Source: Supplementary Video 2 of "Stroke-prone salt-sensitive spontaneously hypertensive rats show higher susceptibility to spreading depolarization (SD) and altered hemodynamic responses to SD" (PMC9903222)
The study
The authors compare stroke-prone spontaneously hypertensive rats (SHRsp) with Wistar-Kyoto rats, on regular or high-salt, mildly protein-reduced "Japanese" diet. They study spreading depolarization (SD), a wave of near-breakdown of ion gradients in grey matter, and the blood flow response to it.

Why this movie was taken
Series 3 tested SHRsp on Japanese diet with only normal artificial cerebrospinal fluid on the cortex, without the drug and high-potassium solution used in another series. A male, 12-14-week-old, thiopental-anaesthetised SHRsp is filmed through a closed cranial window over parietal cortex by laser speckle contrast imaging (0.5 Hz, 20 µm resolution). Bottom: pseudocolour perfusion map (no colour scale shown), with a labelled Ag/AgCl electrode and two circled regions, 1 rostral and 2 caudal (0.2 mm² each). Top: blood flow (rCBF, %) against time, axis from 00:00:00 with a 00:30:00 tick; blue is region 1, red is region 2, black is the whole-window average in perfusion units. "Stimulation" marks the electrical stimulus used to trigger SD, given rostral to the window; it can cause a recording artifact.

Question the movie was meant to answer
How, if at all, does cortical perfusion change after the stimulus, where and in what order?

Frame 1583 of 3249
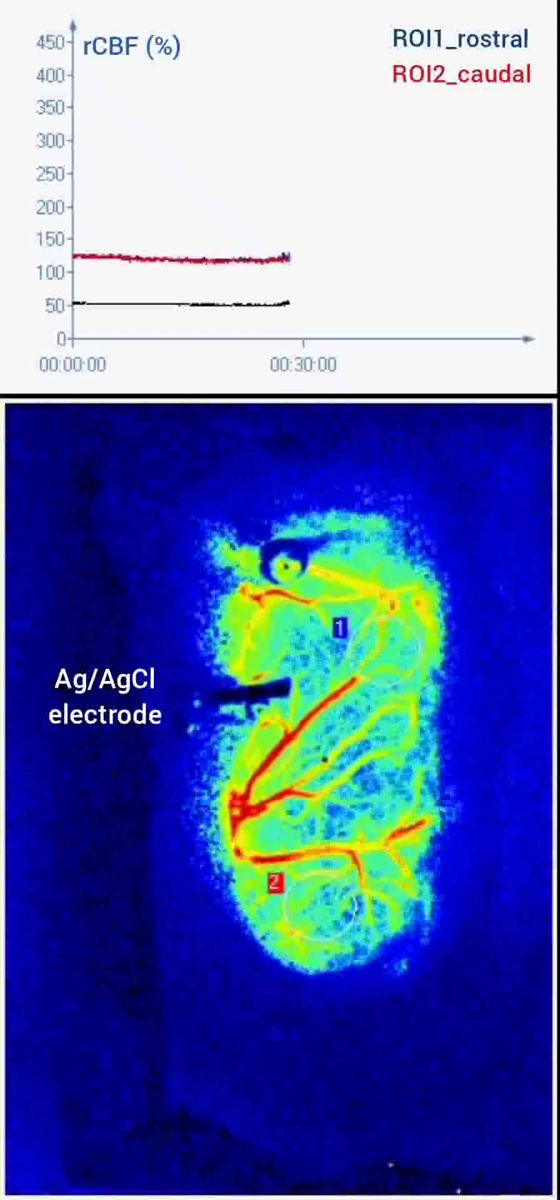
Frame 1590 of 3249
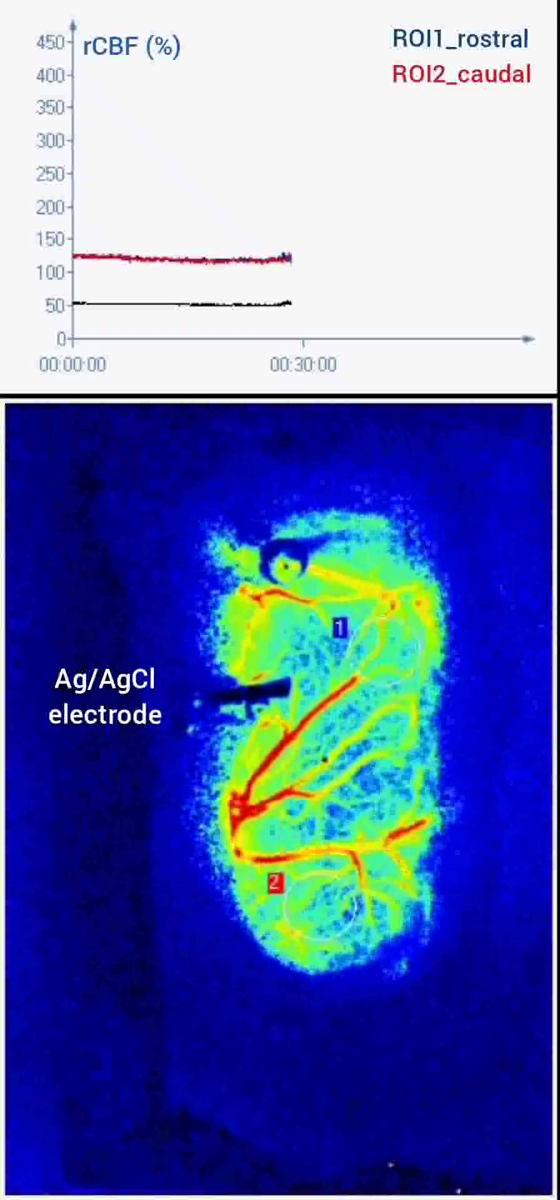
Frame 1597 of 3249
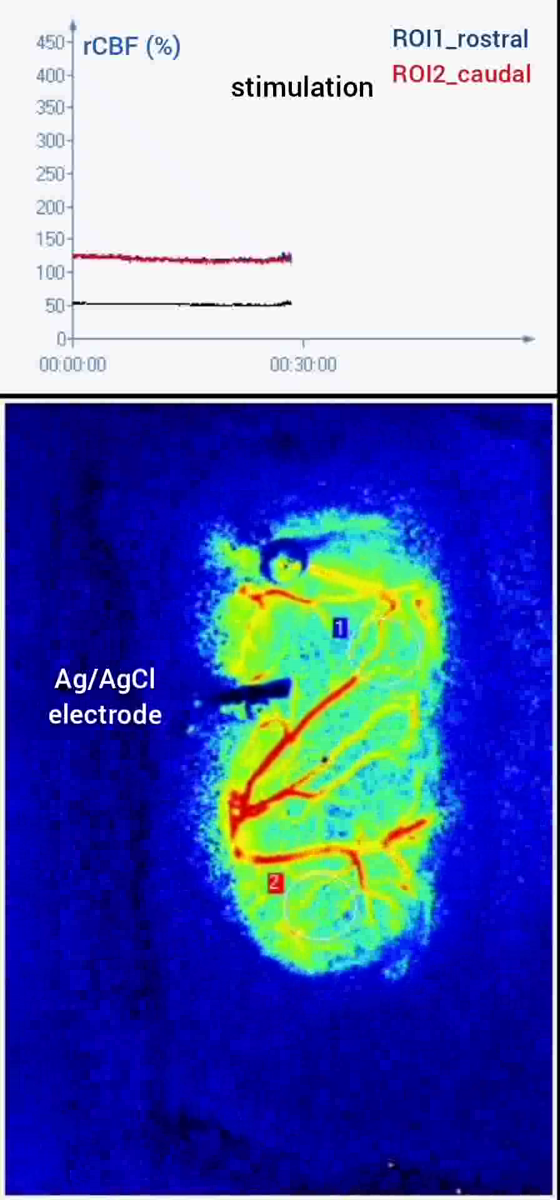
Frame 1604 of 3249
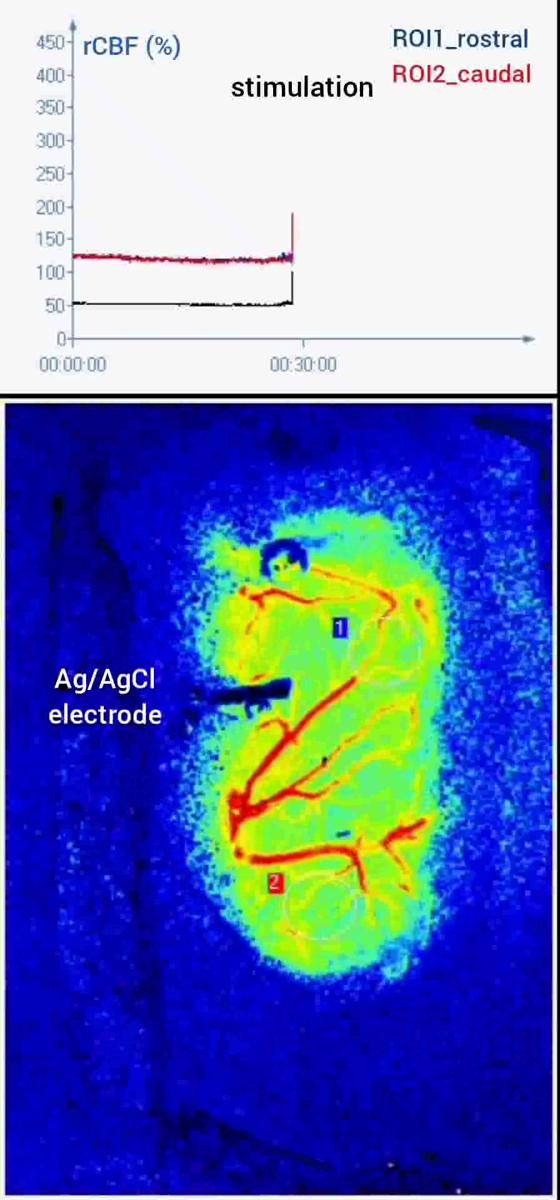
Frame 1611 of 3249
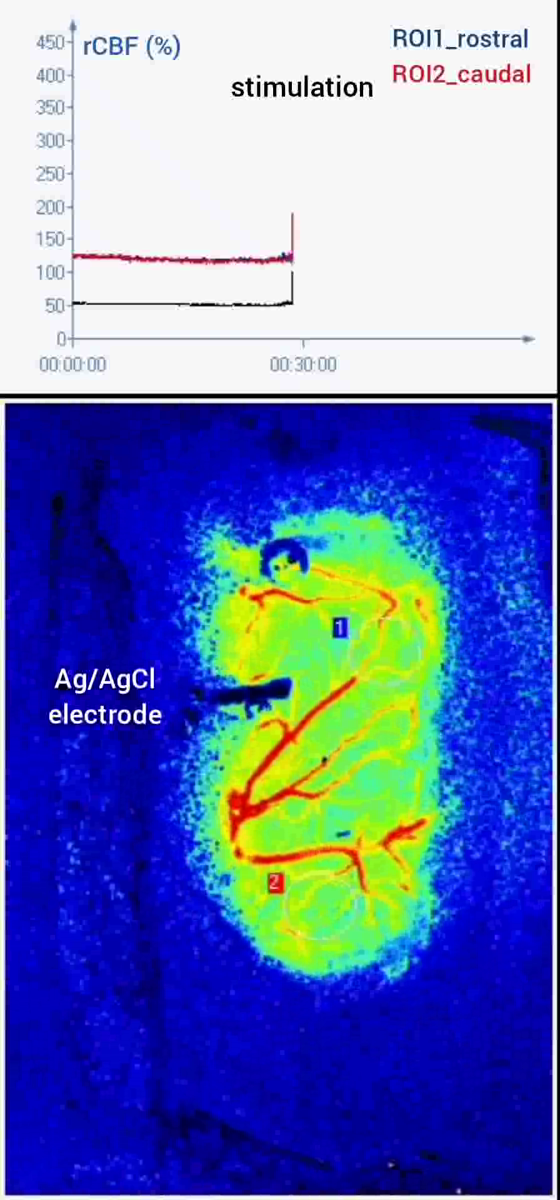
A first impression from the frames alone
One pial trunk abruptly loses flow signal before the stimulus and regains it in stages. Seen: the trunk is wide and strong in frame 1578. By frame 1583 it is reduced to a thin, weak line, before any stimulation mark, while the diagonal trunk and the trunk's far tip keep their flow. It stays thin through the artifact to frame 1618, partly refills along its base at frames 1671-1681 while its far branches weaken, and is fully broad at frame 1702. Parenchyma beside it is not lost. Inference: reversible compression, venous collapse or spasm of one vessel, possibly from lowering the stimulation electrode, with drainage or supply shared by neighbours. Its return from the base outward suggests refilling from the convergence side. It matters because the SD then crossed territory served by a recently disturbed vessel.

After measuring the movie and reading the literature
A brain surface vessel briefly lost flow signal
In one rat, in the last 70-80 seconds before the stimulus, a large surface vessel (probably a vein) twice lost its flow signal from its outer end while a thin neighbouring channel brightened, and it recovered fully.

What cannot be settled comes first. The movie does not tell artery from vein, gives no flow direction, and comes without a laboratory log, raw intensity or a pressure trace. It is one rat.

What is seen is firm. A large surface trunk in the caudal window loses its flow signal before the stimulus: on a colour index its outer segment falls from 240 (SD 1) to 163 and its middle from 245 to about 187 between frames 1573 and 1591. Loss starts at the outer end, then reaches the middle, and the base narrows last. Signal returns from the base outward and is complete at frame 1705, as flow rises across the window. Landmarks did not move and fine detail stayed sharp.

The first reader missed a smaller episode at frames 1525-1549, limited to the outer end, which fully recovered. So there are two episodes in the last 70-80 seconds before the stimulus and none in the preceding 27 minutes. Nor is the trunk alone: a thin rostral channel brightens in both episodes and is the largest gain in both change maps. In the rostral window alone, the two maps correlate at 0.68, against at most 0.22 for random baseline intervals.

The best reading is a brief change of venous drainage, with inflow from the outer end slowed or diverted, at about 0.55. The trunk's remaining stream lies on the side of the caudal branch, whose own signal is unchanged, and the tissue beside the trunk is spared at onset. Handling before stimulation is a guess from timing.

Several measurements go against this reading. The trunk narrows at lower thresholds too, so partial collapse stays possible (about 0.2). The far tip dims in the first episode but brightens in the second. Trunk and channel are not linked outside the episodes. The diagonal trunk, which the first reader thought unaffected, dims slightly (all). The stimulation site is at the opposite end of the window.

The paper uses the movie only as an example of normal hyperaemia. All seven figures and the supplement were opened, and the main text was read as passages; I found no mention of the event. Video 1, the only other movie, shows vessel losses only during spreading ischemia. The nearest paper opened shows that mechanical load reversibly lowers venous speckle flow in rats. What remains new is small: a brief, unintended episode with an opposite change in a neighbouring channel. Hyperaemia later reached both regions, so there is no sign that it altered the wave.

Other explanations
Local compression or partial collapse of the trunk: about 0.2. For: narrowing at all four positions. Against: base core keeps full signal, caudal branch unchanged, a distant channel brightens 2 of 2 times. It may also coexist with redistribution.
Systemic pressure or breathing change, or spontaneous venous instability by coincidence: about 0.12. For: diagonal and rostral vessels dim slightly too, lateral tissue dims later. Against: 0 episodes in 27 min, 2 in the last 80 s; adjacent tissue unchanged at onset. Not testable without the pressure trace.
Arterial spasm or embolus: about 0.08. Against: tissue beside it unchanged at onset, episode 1 recovers within about 30 s. Not excluded without identifying the vessel.
Optical artefact: about 0.05. Against: vessel-shaped, sequential, no shift, detail index unchanged. Raw intensity unavailable.
SD itself: very unlikely; both onsets precede the stimulus and SD hyperaemia enters rostrally after about frame 1657.

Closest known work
Nearest: PMC9022537 (opened in passages): rat laser speckle; epidural balloon or subdural haematoma reversibly lowers flow in cortical veins and arteries. Same: mechanical load can reversibly lower venous speckle flow. Differs: large load, minutes, general fall, no brightening neighbour reported in the passages read.
PMC5997957 (opened): mouse; clotting one ascending vein removes its speckle signal and triggers SD in 2 of 9. Differs: permanent clot; here the SD followed a labelled stimulus.
Venule occlusion with flow reversal in rat cortex (2011) is from memory only; not found in the collection, so untested.
Left as new: only that a brief, reversible episode with an opposite change in a neighbouring channel occurs without intended occlusion, in one rat.

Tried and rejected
Shift or defocus: no step. Single-vessel event: rejected, a rostral channel changes in 2 of 2 episodes. "Lumen width unchanged": I dropped this claim, since the trunk narrows at lower thresholds. Trunk-channel correlation of -0.89 was chosen after seeing the maps and covers 16 frames; outside the episodes it is -0.18. Whole-window map correlation 0.44 was dominated by the trunk, so it was repeated by region. Drift explains late dips in fixed tiles. The change maps also contain many small gains and losses of about 10 index units in tissue, so only the largest clusters were used. One analysis gave no output and was redone. Trace colour separation was too coarse for exact values. Literature searches: checks.

